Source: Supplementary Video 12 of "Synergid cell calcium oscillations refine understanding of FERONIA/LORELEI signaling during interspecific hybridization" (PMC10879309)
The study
The authors dissect pollinated Arabidopsis thaliana pistils, lay out the ovules on medium and film pollen tubes meeting synergid cells, the cells flanking the egg. They record synergid calcium with females that are wild type or lack FERONIA (FER) or LORELEI, and with pollen from the same species, other species or a mutant.

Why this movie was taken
It is one of the female mutant × pollen mutant crosses. The female is a fer mutant whose synergid cells express the FRET calcium sensor Yellow Cameleon 3.60 (pMYB98:YC3.60). The pollen is from the A. thaliana myb97, 101, 120 triple mutant, which lacks three pollen tube transcription factors; pollen tubes carry red fluorescence. Sensor signal was computed as a YFP/CFP ratio inside hand-drawn synergid regions; the speckled coloured patch is presumably that region. No colour key is given, so which colours mean higher calcium is unsure. Confocal, single panel, 10 s between images by the methods, starting before pollen tube contact and continuing for 1 h after it. No clock or scale bar; the image field is tilted.

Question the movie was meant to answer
Does the calcium signal in fer mutant synergid cells change over time around the arrival of a myb triple-mutant pollen tube, and if so how?

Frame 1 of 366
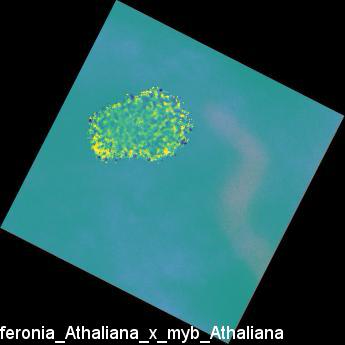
The two synergids flank the egg at the micropylar end of the ovule, where they secrete peptides that attract the pollen tube and then receive it. In wild-type crosses, tube arrival sets off synergid calcium oscillations, and the tube later bursts to release two sperm as the receptive synergid dies. FERONIA, a receptor kinase at the synergids' filiform apparatus, works with LORELEI in this exchange. In fer ovules, tubes typically fail to burst and overgrow inside. Tubes lacking MYB97, MYB101 and MYB120 also often fail to stop and burst, because they misexpress genes needed for the dialogue. This cross therefore impairs both partners, and asks whether fer synergids still produce any calcium response to such a tube.

At the start, the tube has approached along a winding path and its faint tip lies just short of the YC3.60-expressing synergid region, with no contact evident in this plane. It has probably been guided there, since attraction largely survives in fer ovules. The synergid ratio is fairly even in the interior and mottled at the edge, where weak sensor signal makes ratios noisy, so those specks need not be local calcium peaks. The two synergids cannot be told apart, and this single frame serves only as a pre-contact baseline.

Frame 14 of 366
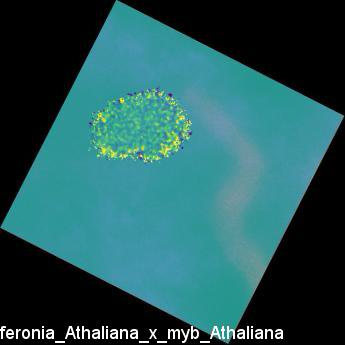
The myb triple-mutant tube is still growing at its tip and closes most of the remaining gap to the fer synergids in about two minutes. Its faint apex extends toward the near flank of the YC3.60 region and now lies almost against it, though contact cannot be confirmed in this plane. Tubes elongate only at the apex, by vesicle secretion, so the slight sideways shift of the older shank is probably the tube flexing or the sample settling. Continued advance toward these cells fits guidance that still works without FERONIA and the three MYBs.

The synergids show no calcium pulse in response to this approach. High-ratio patches at the edge appear and vanish between images, on the side facing the tube and elsewhere, as expected from noise. Beneath them the interior ratio does fall, modestly but by more than the flicker. Resting calcium could be settling after dissection, but bleaching of YFP faster than CFP would look the same. Any trigger for a rise probably needs closer or longer contact than this.

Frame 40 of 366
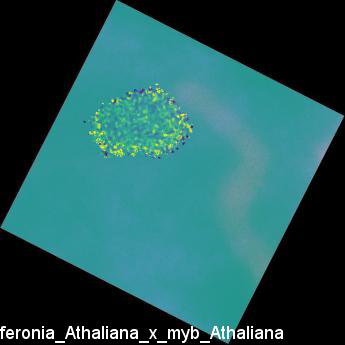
The myb triple-mutant tube has slowed sharply at the fer synergids. In about four minutes its apex gains only a little ground along the near flank of the YC3.60 region, most of it in the first minute and a half. The apical stretch is broader and easier to see, so more of the tip has probably grown or moved into the focal plane. In wild-type crosses tubes also slow on reaching the synergids, but here the slowing could equally reflect growth out of the plane or resistance from the micropylar tissue. The older shank bows slightly outward, perhaps flexing as the tip pushes on. The tube stays intact, with no sign of discharge.

The synergids still produce no calcium pulse, even with the tip this close. Their interior ratio only continues its slow decline, and edge patches come and go. A drift that began before the tube arrived and does not change as it slows is unlikely to be a response to it.

Faint tube-like fluorescence appears at the field's far edge, possibly a second tube, which fer ovules often attract.

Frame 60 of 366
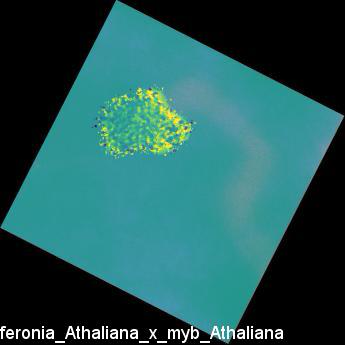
The fer synergids now show their first coherent calcium signal, on the side pressed by the myb triple-mutant tube. Over the first two minutes or so their tube-facing flank goes from convex to indented, with the broad tube apex in the hollow. The tip is probably pushing on the cells, though a wall-to-wall touch is not resolved.

The YC3.60 ratio then rises abruptly, within about 30 s. The high-ratio zone is continuous along the indented flank and spreads into the tube-side half, while the far half changes much less, assuming the usual scale for high calcium. This exceeds the earlier edge flicker, and probably reflects calcium entry or release triggered by touch or tube-derived signals. Earlier work found the normal response lost in fer, so this may be a FERONIA-independent route. One image cannot show whether it lasts or repeats, and channel misalignment as the cells deform could contribute.

The tube stays intact. The far-edge fluorescence has faded, leaving a second tube unsupported.

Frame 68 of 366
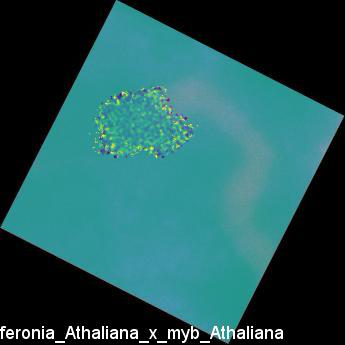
The fer synergids bring calcium back down: the rise against the myb triple-mutant tube was a brief transient, not a sustained elevation. More than half of the YC3.60 signal drops within about 10 s. A weaker elevation lingers along the indented flank and in the lobe below the tube apex, and about 50 s after the peak the ratio climbs again to roughly two-fifths of it on the tube side, reaching part of the far half too. By 80 s only a small excess remains on the slowly declining baseline, with edge speckle.

Calcium pumps and exchangers probably clear the ion once entry or release stops, so the cells can still restore resting calcium, and neither synergid shows the collapse expected of cell death. The indentation persists after the signal fades, so static deformation alone does not explain the high ratio, though sudden movement between channel exposures still could. A small step in tube and ovule brightness comes just after the main peak, so a focus change may colour the second rise but not the first. If the signal is real, sustained pressing did not sustain it. The tube apex stays in place and intact, without clear advance or discharge. A transient with one weaker echo does not establish oscillation.

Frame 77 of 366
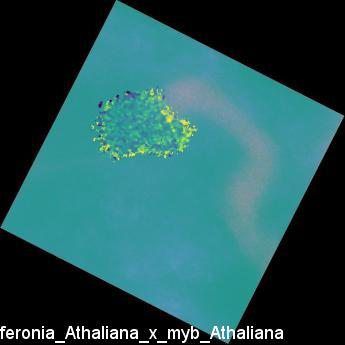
The fer synergids stay close to their slowly declining resting ratio for about 80 s, then the YC3.60 ratio rises again within 20 s or less along the flank indented by the myb triple-mutant tube and through the lobe beside it. The rise is more continuous than the preceding flicker and comes just under three minutes after the first, so it could be a second, weaker calcium pulse from the pressed side. Most of the interior barely changes, arguing against a cell-wide wave.

An optical change is at least as good an explanation. In this same image the tube brightens by about two-fifths and the surrounding ovule signal shifts too, so the focal plane or imaging conditions probably changed across the whole field. A new plane would cut the lobe and the tube-pressed wall differently, and a small shift between channel exposures could add to the high tube-facing edge. The rise at first indentation is more secure, because no such field-wide step came with it and it reached deeper into the cells.

The tube is still intact, with no discharge, and the synergids keep their shape. Two brief rises do not yet establish oscillation.

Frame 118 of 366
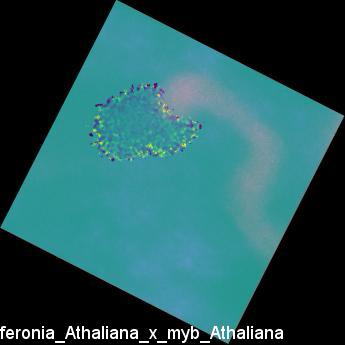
The fer synergids carry the second rise a little further, with the lobe beside the myb triple-mutant tube brightest within 10–30 s, then settle back by about a minute. The tube brightens further and the visible synergid area grows by about a quarter over the same images, so a new focal plane still qualifies that rise. 

Roughly four and a half minutes after the second rise began, they raise calcium a third time, and far more convincingly. The YC3.60 ratio climbs over about 30 s through the whole interior, strongest along the indented flank, the lobe and the lower edge, and loses more than half of the gain in the next 10 s. All sides rise together and the rest of the field stays steady, so neither movement between exposures nor refocusing explains it well. About 90 s after this peak a weaker rise follows, mainly on the tube side. The interior then returns to a baseline lower than before.

The spacing is uneven, suggesting sporadic pulses rather than a regular oscillation. If real, they show that cells without FERONIA can still mobilise calcium, probably in response to touch or tube-derived signals.

The tube's apex stays intact in a deeper hollow while its shank bows outward, perhaps from continued pushing against resistance. Neither discharge nor synergid collapse is visible.

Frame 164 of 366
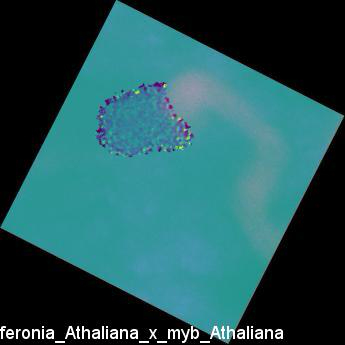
The fer synergids show no further clear calcium rise over almost eight minutes. Beneath the edge noise their interior YC3.60 ratio slides steadily downward, so the earlier elevations look like isolated events on a falling baseline rather than a steady oscillation. A gradual decline of this kind fits bleaching at least as well as falling resting calcium. The flank facing the myb triple-mutant tube now tends toward low ratios where it earlier read high. Local calcium loss is possible, but channel misalignment or tube fluorescence overlapping the thin edge is likelier.

The cells change shape instead, mostly in the second half of this interval: the lobe beside the tube and the opposite end draw in, and the hollow then flattens. The tube apex does not advance, while its shank bends further outward, so growth force may be going into bending rather than indenting the cells. Tissue rotation, focus drift or water loss could also explain the smaller outline. With an intact tube and persistent sensor signal, this is not evidence of reception or synergid death.

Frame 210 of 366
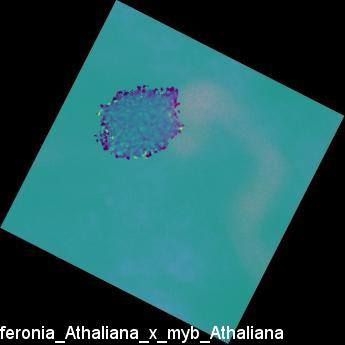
The fer synergids raise calcium once more, about eleven minutes after the third rise peaked, and this response lasts longest. The YC3.60 ratio climbs through the whole interior within about 40 s, strongest in the lobe beside the myb triple-mutant tube and along the lower edge. It dips, then stays raised at about half its peak for most of the next two minutes. A smaller rise follows about 200 s after the peak, and from then on the ratio only declines slowly. Every side of the cells rises together, with no change in the tube or surrounding field, so movement or refocusing explains this poorly and a real pulse is likely. Sparse, uneven pulses still fit better than a regular oscillation.

While the ratio is still raised, the tube apparently resumes growth. Faint tube fluorescence appears beyond the former apex within a minute of the peak and extends down the synergid flank over the next four minutes, then slows. It fills the space the lobe gives up. The tube is probably pushing the lobe aside or growing past it, which also explains the earlier reshaping better than water loss. The prolonged signal may therefore accompany this new contact, though the timing cannot show which causes which. Growing past without bursting would fit failed reception in both mutants. A focus shift could also reveal this segment, but its confined shape and the still-fluorescent shank argue against discharge.

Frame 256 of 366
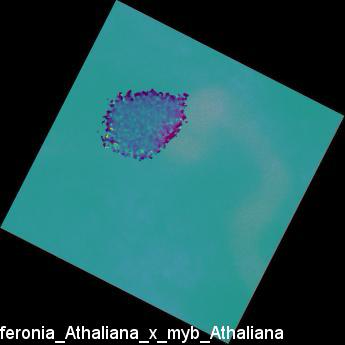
The myb triple-mutant tube keeps spreading along the fer synergids without bursting. Over nearly eight minutes, the faint segment beyond its former apex broadens and reaches slightly further along their lower flank, and the adjoining lobe gives way to a straight, slanted edge. The growth is slow and persists after a slight drift that carries cells and tube together, so tip growth displacing or skirting the synergids now looks likelier than a focus shift alone, though focus may add to it. The former apex fades while the new segment holds its brightness, perhaps as the older part leaves the plane or its cytoplasm moves forward.

The synergids show no new calcium pulse: inside, the YC3.60 ratio only continues its smooth, slow decline, unusually free of fluctuation. The band strengthening along the pressed flank is probably tube fluorescence over low-ratio edge pixels rather than a calcium change. Continued close apposition therefore does not sustain calcium signalling here, and neither discharge nor synergid collapse follows, consistent with failed reception.

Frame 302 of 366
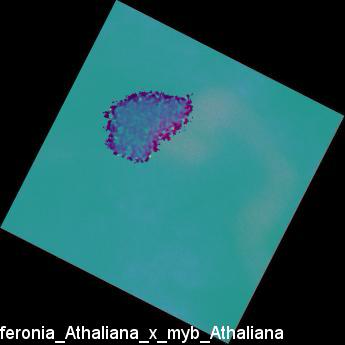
The myb triple-mutant tube presses a new hollow into the fer synergids but gains little ground past them. Over nearly eight minutes their straight, slanted flank becomes concave, with the newer tube segment lying in the hollow. That segment does not clearly lengthen once the drift of cells and tube is allowed for, while the shank bows further outward. Continued growth is probably being spent on pushing and bending, as earlier, although growth out of the plane could also contribute. The tube's brightness dips slightly and recovers rather than dropping, so it has not emptied in a burst.

The synergids answer this renewed pressing, if at all, only weakly. After a long quiet stretch the interior YC3.60 ratio lifts briefly at least three times, from about two and a half to seven minutes into this interval. Each rise is strongest on the tube side and at most about half as large as the last full pulse. They could be small calcium pulses. However, the cells and tube shift and the outline flickers over the same minutes, most of all at the second of the larger rises, so movement may account for some or all of them. The ratio then returns to its slow decline. The low-ratio band along the pressed flank widens inward, probably because the tube overlaps a thinned edge. Indentation alone therefore does not reliably trigger strong calcium pulses here, so the earlier ones needed some other cue, or the cells have become less responsive. Both sides remain intact, with no discharge or synergid collapse.

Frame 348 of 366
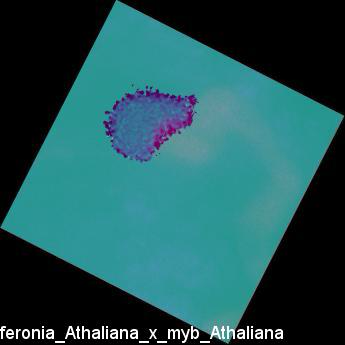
The fer synergids and the myb triple-mutant tube stay in a standoff for almost eight minutes more, with neither calcium signalling nor discharge. The interior YC3.60 ratio slips only slightly and no pulse appears, so the last strong rise is now about half an hour past and the weak, uncertain ones more than eight minutes. Quiet cells beside a persistent tube suggest that the signalling cue has gone or the synergids have become less responsive. They keep their sensor and hollowed shape, arguing against death.

The tube segment in the hollow remains visible but barely lengthens, so growth has probably nearly stalled in this plane. Its older, distant shank fades slightly while the stretch beside the synergids persists. Tubes are known to keep their living cytoplasm near the tip, behind callose plugs, which could explain this, though a focus shift is as likely. A burst should instead empty the apical part. Faint fluorescence at the far edge is too indistinct to call a second tube.

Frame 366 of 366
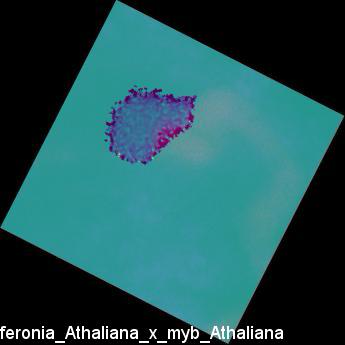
The standoff between the fer synergids and the myb triple-mutant tube holds to the end. Over these last three minutes, the YC3.60 ratio stays level inside the cells, even when a small step in brightness suggests a refocus. The edge specks and the depth of the hollow vary only from image to image, and the tube segment beside them neither clearly lengthens nor empties. The final state is therefore an intact tube beside living-looking synergids, without discharge or collapse, as expected when reception fails.

This ovule showed a few brief ratio rises after the tube came close, at widening intervals of about three, four and a half and eleven minutes, some followed by a weaker echo. Later came only a cluster of weak, uncertain rises as the tube pressed in again, and then about eleven quiet minutes. In the authors' wild-type cross, small pulses instead repeat every minute or two until a cell-wide surge accompanies emptying of the tube. The more cell-wide rises here suggest that synergids without FERONIA can still mobilise calcium, but do not sustain regular oscillation or reach that final surge. The cue probably faded or the cells became less responsive. With both partners mutant, this movie cannot say which defect ended the signalling, and focus or movement artefacts still qualify the weaker rises.

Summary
Synergids guide the pollen tube in and then exchange signals with it. In wild-type crosses, this involves calcium oscillations, tube burst and death of the receptive synergid. Here the myb triple-mutant tube reached the fer synergids within about 6.5 min (10 s per frame), slowed, and indented their near flank by about 10 min. The YC3.60 ratio then rose briefly, mostly on the pressed side, with a weaker echo 50 s later. Further rises followed near 13, 17 and 28 min. The one near 13 min was weak and coincided with a field-wide brightness step, so it may be a focus artefact. Those near 17 and 28 min involved the whole interior with the rest of the field steady. The first of these halved within 10 s and had a weaker successor 90 s later. The second stayed partly raised for over two minutes and was followed by a smaller rise near 31 min. From about 28–29 min, while the ratio was still raised, the tube apparently grew on along the synergid flank, later pressed a new hollow and nearly stalled. Weak rises between about 45 and 49 min coincided with shifting of the cells and are uncertain. The last 11 min were quiet. Throughout, the interior baseline drifted down, starting before contact. I saw neither tube discharge nor synergid collapse.

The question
Partly. The fer synergid signal does change around tube arrival. The ratio shows no pulse during the approach (frames 1–40), rises at close apposition (frame 60, echo at 65) and is nearly back by frame 68. Sparse rises recur around frames 77–80, 104 (weaker at 113) and 168–180 (weaker at 188), without a regular rhythm. Only weak, doubtful ones follow (frames 271–297), and none after frame 300. Beneath them the ratio declines smoothly from the first minutes to the end. The movie does not settle whether every rise is calcium. No colour key is given, although in the authors' wild-type cross the colours read here as high flash through the synergids as the tube empties. Edges are noisy, cells move, focus steps, and bleaching could lower the ratio. It is one ovule with both partners mutant, so it cannot assign the defect to FER or the MYBs. The authors' quantified traces are needed.

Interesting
1. Strong rises occur early, but renewed indentation around frames 256–302 evokes only weak, movement-confounded ones. In the authors' wild-type female crossed with the same pollen mutant, pulses instead become larger late in the movie. The fer synergids may become less responsive, or strong rises may need a tube-derived cue beyond pressure. Confidence is low to moderate, with one ovule each. Pressing fer and wild-type synergids repeatedly with a microprobe, with and without tube extracts, would test this.

2. The interior ratio falls over the hour, beginning before contact. A similar slow decline occurs in the authors' lorelei × myb movie, so faster bleaching of YFP than CFP is likelier than a drop in resting calcium after failed reception, and could also shrink late pulses. I am sure of the drift, not its cause. Unpollinated fer ovules imaged identically, or a calcium-insensitive sensor, would separate these.

3. The longest calcium response overlaps the moment when the tube starts to extend along the synergid flank without bursting. New contact may prolong the signal, or the overlap may be chance. The tube may lack an arrest signal yet stay attracted or confined. Confidence is moderate for the growth, because focus may contribute, and low for the link. Three-dimensional imaging with tip and callose markers, across all four FER/MYB combinations, would test it.

